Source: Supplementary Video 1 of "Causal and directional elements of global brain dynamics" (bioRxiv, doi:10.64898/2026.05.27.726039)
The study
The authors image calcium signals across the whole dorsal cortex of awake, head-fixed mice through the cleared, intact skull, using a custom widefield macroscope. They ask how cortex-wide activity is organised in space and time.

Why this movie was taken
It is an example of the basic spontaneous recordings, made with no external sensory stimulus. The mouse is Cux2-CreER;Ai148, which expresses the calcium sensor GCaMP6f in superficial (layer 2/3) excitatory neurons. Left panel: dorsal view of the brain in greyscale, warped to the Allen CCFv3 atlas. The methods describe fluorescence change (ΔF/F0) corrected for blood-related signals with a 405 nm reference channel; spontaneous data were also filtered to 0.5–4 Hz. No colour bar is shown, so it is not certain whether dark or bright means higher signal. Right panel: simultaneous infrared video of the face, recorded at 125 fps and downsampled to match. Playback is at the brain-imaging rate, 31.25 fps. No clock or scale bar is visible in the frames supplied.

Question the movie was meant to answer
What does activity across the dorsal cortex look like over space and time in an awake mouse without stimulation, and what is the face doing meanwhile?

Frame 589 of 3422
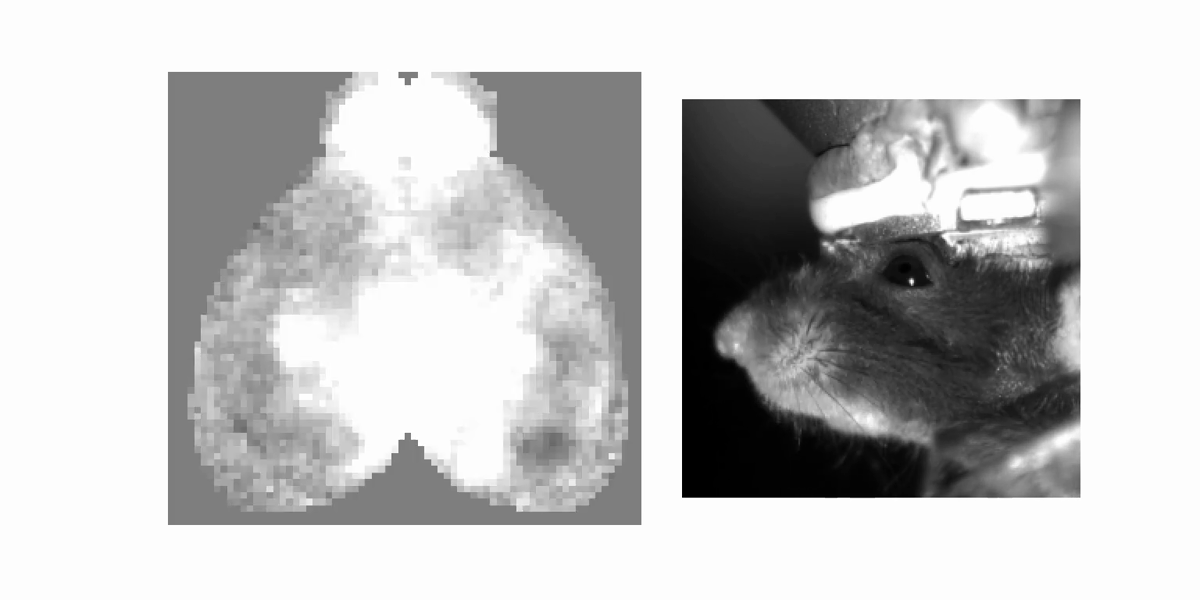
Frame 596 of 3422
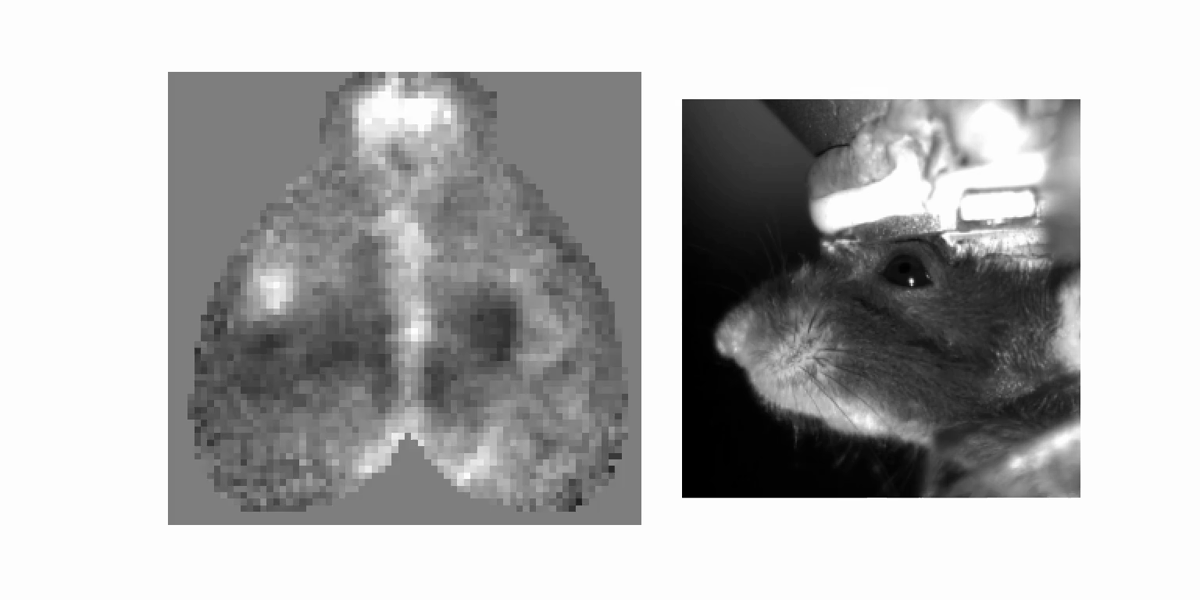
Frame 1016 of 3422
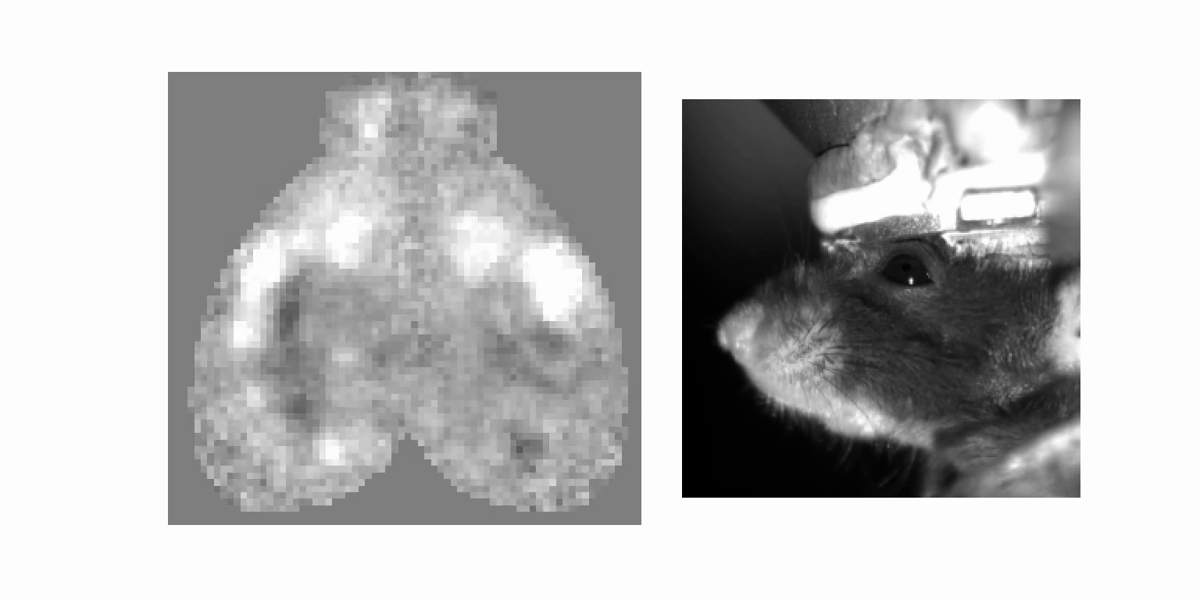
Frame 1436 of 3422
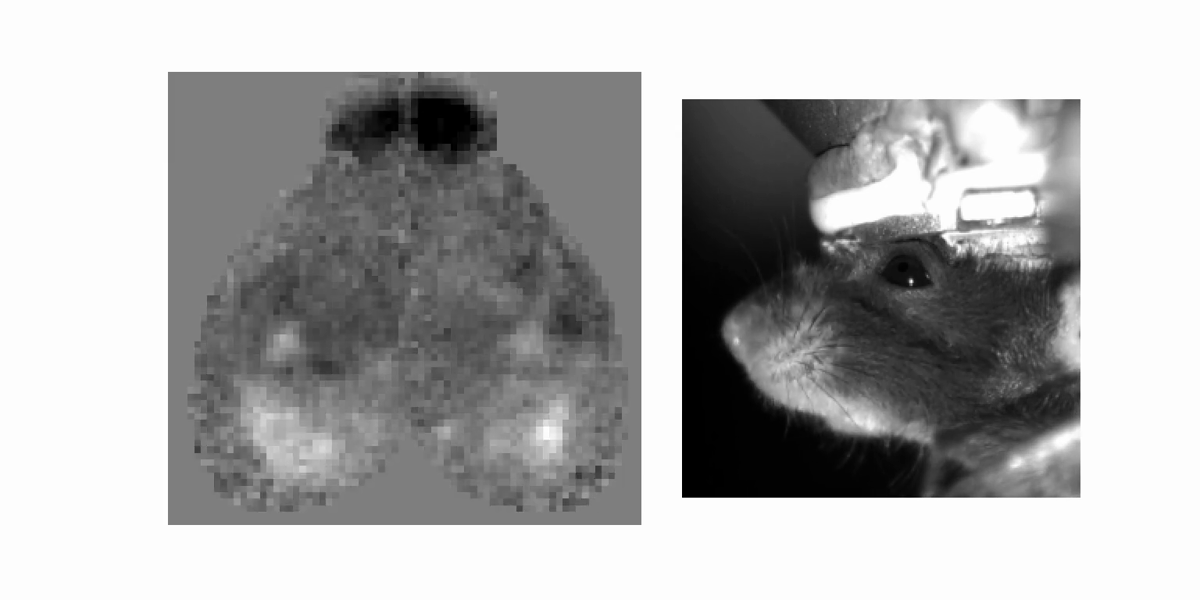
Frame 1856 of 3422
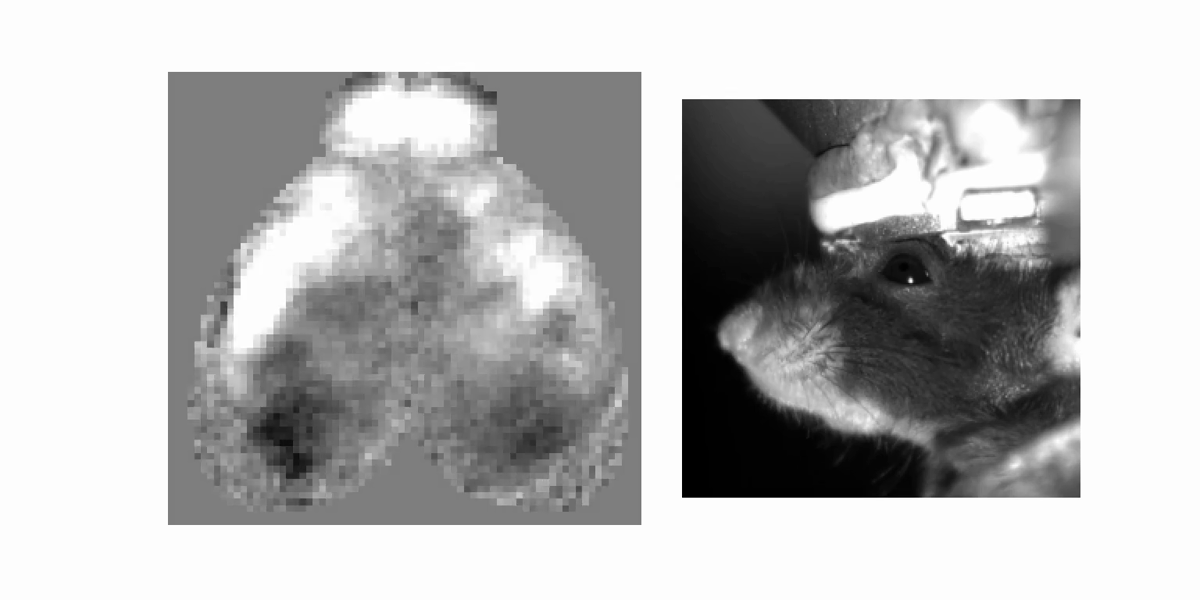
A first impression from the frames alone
A deep medial dark phase precedes the bright medial events and can be deeper than the one that follows. Seen: limb, parietal and retrosplenial cortex is at the dark extreme at frame 573, saturates bright at 589 and is only moderately dark at 596. Per the notes, dark-then-bright order recurs near 54.9-55.5 s, 76.6-77.4 s, 86.2-86.4 s and around frames 2787-2815. The dark shape at 573 roughly outlines the territory that later brightens, and is larger in one hemisphere. Established: a causal band-pass filter makes undershoot after a transient, and a zero-phase one makes roughly equal troughs on both sides; neither easily gives a deep trough before and a shallow one after. Inference: layer 2/3 neurons of this network may be genuinely quieted, or caught in a down-state, before being recruited together, so the event would be a two-stage switch rather than a single burst. The 90.1 s event also has a dark phase after it (2848), so the asymmetry is not universal.

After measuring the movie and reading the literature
Dark phase before medial bursts: likely filter artefact
In this one movie the map turns dark up to about half a second before the five named bright bursts in the middle of the cortex, but the two-way time filter the authors describe draws such a dip ahead of any fast-rising, slow-fading calcium signal, so the movie is not evidence that the neurons go quiet first.

What would decide the question, unfiltered medial traces with the 405 nm channel, is not available. What follows shows that the inference of neural quieting is unsafe; it does not prove the filter is the cause.

The pattern is there, in one movie of one mouse. In 5 of 5 named medial events, limb, parietal and retrosplenial cortex falls to -80 to -108 grey units 0.2-0.6 s before the sampled bright peak, and the trough within one second after is shallower (-44 to -75). Over all medial peaks above 2 SD the earlier trough is deeper in 11 of 12 (p=0.027); at a lower threshold in 22 of 35 (p=0.38), so the claim is limited to large medial peaks. The dark map is roughly the negative of the later bright map in 6 of 7 events.

The reader's argument rested on the belief that a zero-phase filter makes equal troughs on both sides. That holds only for symmetric events. Spontaneous data here were filtered 0.5-4 Hz, zero-phase. All 40 synthetic fast-rise, slow-decay events passed through that filter gained a deeper trough before the peak, 1.35 to 5.3 times the later one. Random positive events sampled like the movie did so in 69-92% of peaks; events without slow decay in about half. The authors omit this filter from stimulation and task data because later activity would contaminate the earlier period.

Several results go against a filter-only account. The movie's later troughs (-0.63 of peak) are deeper than in any simulated train (-0.29 to -0.45). The asymmetry is not significant in visual, barrel or anterolateral cortex, although the filter acts everywhere. Leads of 0.38-0.58 s in 4 of 5 events need inputs lasting about half a second or more. Slow rhythm, neighbouring events, or a small real drop may add.

Blinks complicate the lead example: the eye is partly closed at 571-577 and a midline stripe like the sagittal sinus goes dark, then bright. Eye closure accompanies 2 of 5 named events, but 2 of 4 blink episodes occur elsewhere, so it is not a general cause. The slightly darker right side at 571 follows a right-biased bright phase at 559.

The text and figures I opened report no pre-event dip; the templates are non-negative and could not show one. Some figures were not opened. The other four movies cannot test it. Filter-made biphasic signals are known in electrophysiology. Verdict: real in the display, most likely made largely by processing (about 75%).

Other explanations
1. Real layer 2/3 quieting or a down-state before recruitment, added to the filter effect. For: post-troughs exceed the train simulations and the asymmetry is concentrated in medial regions. Against: the filter alone gives the sign and the asymmetry; face motion around the five events is above median (percentile 0.65-0.83), not deep quiet. Not excluded, since baseline is removed. About 12% as the main contributor.
2. Movement or vessel residue around blinks. For: eye closure in 2 of the 5 named events (571-577; 1729-1735); sinus-like midline stripe at 577-583; bright right rim at 2755 and 2815. Against: no clear eye closure in 3 of 5; 2 of 4 blink episodes (409; 1339-1345) are not at a named event; the dark shapes at 1717 and 2803 follow cortical areas; the paper's medial associative element includes a midline strip. About 10% as main cause; may add to 589 and 2815.
3. Aftermath of an earlier event: at 571 the darker right side follows a right-biased bright phase at 559. Seen in 1 event; difference only 16 of 127 units.
4. Picking the largest peaks: symmetric band-limited events give about 52% pre-deeper (5-95% range up to 0.73), so selection alone is unlikely to give 11 of 12. But the lower threshold gives 22 of 35, n.s., so chance is not fully ruled out.
5. Display clipping: changes ratios, not the dark-then-bright order.

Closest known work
Nearest: PMC5250656 (opened), biphasic cortical spike-LFP correlation as a product of high-pass filtering. Same: a single-phase cortical signal is given a false second lobe by filtering. Differs: causal hardware filter, lobe after the event, electrophysiology.
PMC3391960 (opened), filter effects and artefacts in electrophysiology. Same: non-causal and high-pass filters distort time course. Differs: EEG, onset latency.
What is left as new: only the application to this calcium movie, which is not a biological finding.
PMC6063730 (not opened): layer 2/3 membrane potential by state in awake mice; background to rival 1.
PMC12119086 (not opened): haemodynamic occlusion in GFP imaging; background to rival 2.
Search a check returned no obvious report of widefield quieting before medial events; five searches are weak evidence of absence.

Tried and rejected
Region comparison: asymmetry not significant in V1, barrel and anterolateral cortex, so not a uniform display effect; this also counts against a filter-only account. Non-negative deconvolution, forward versus reversed kernel: reversed fitted equally or better, uninformative. Finer frames near 573: only every 6th frame exists and the viewer returns repeats. Repeated frames: 15 near-identical pairs in both panels, probably the title card; frames to 130 excluded. Peak at 103 rejected as title/fade. Test not possible here: unfiltered traces, 405 nm channel, GFP control.

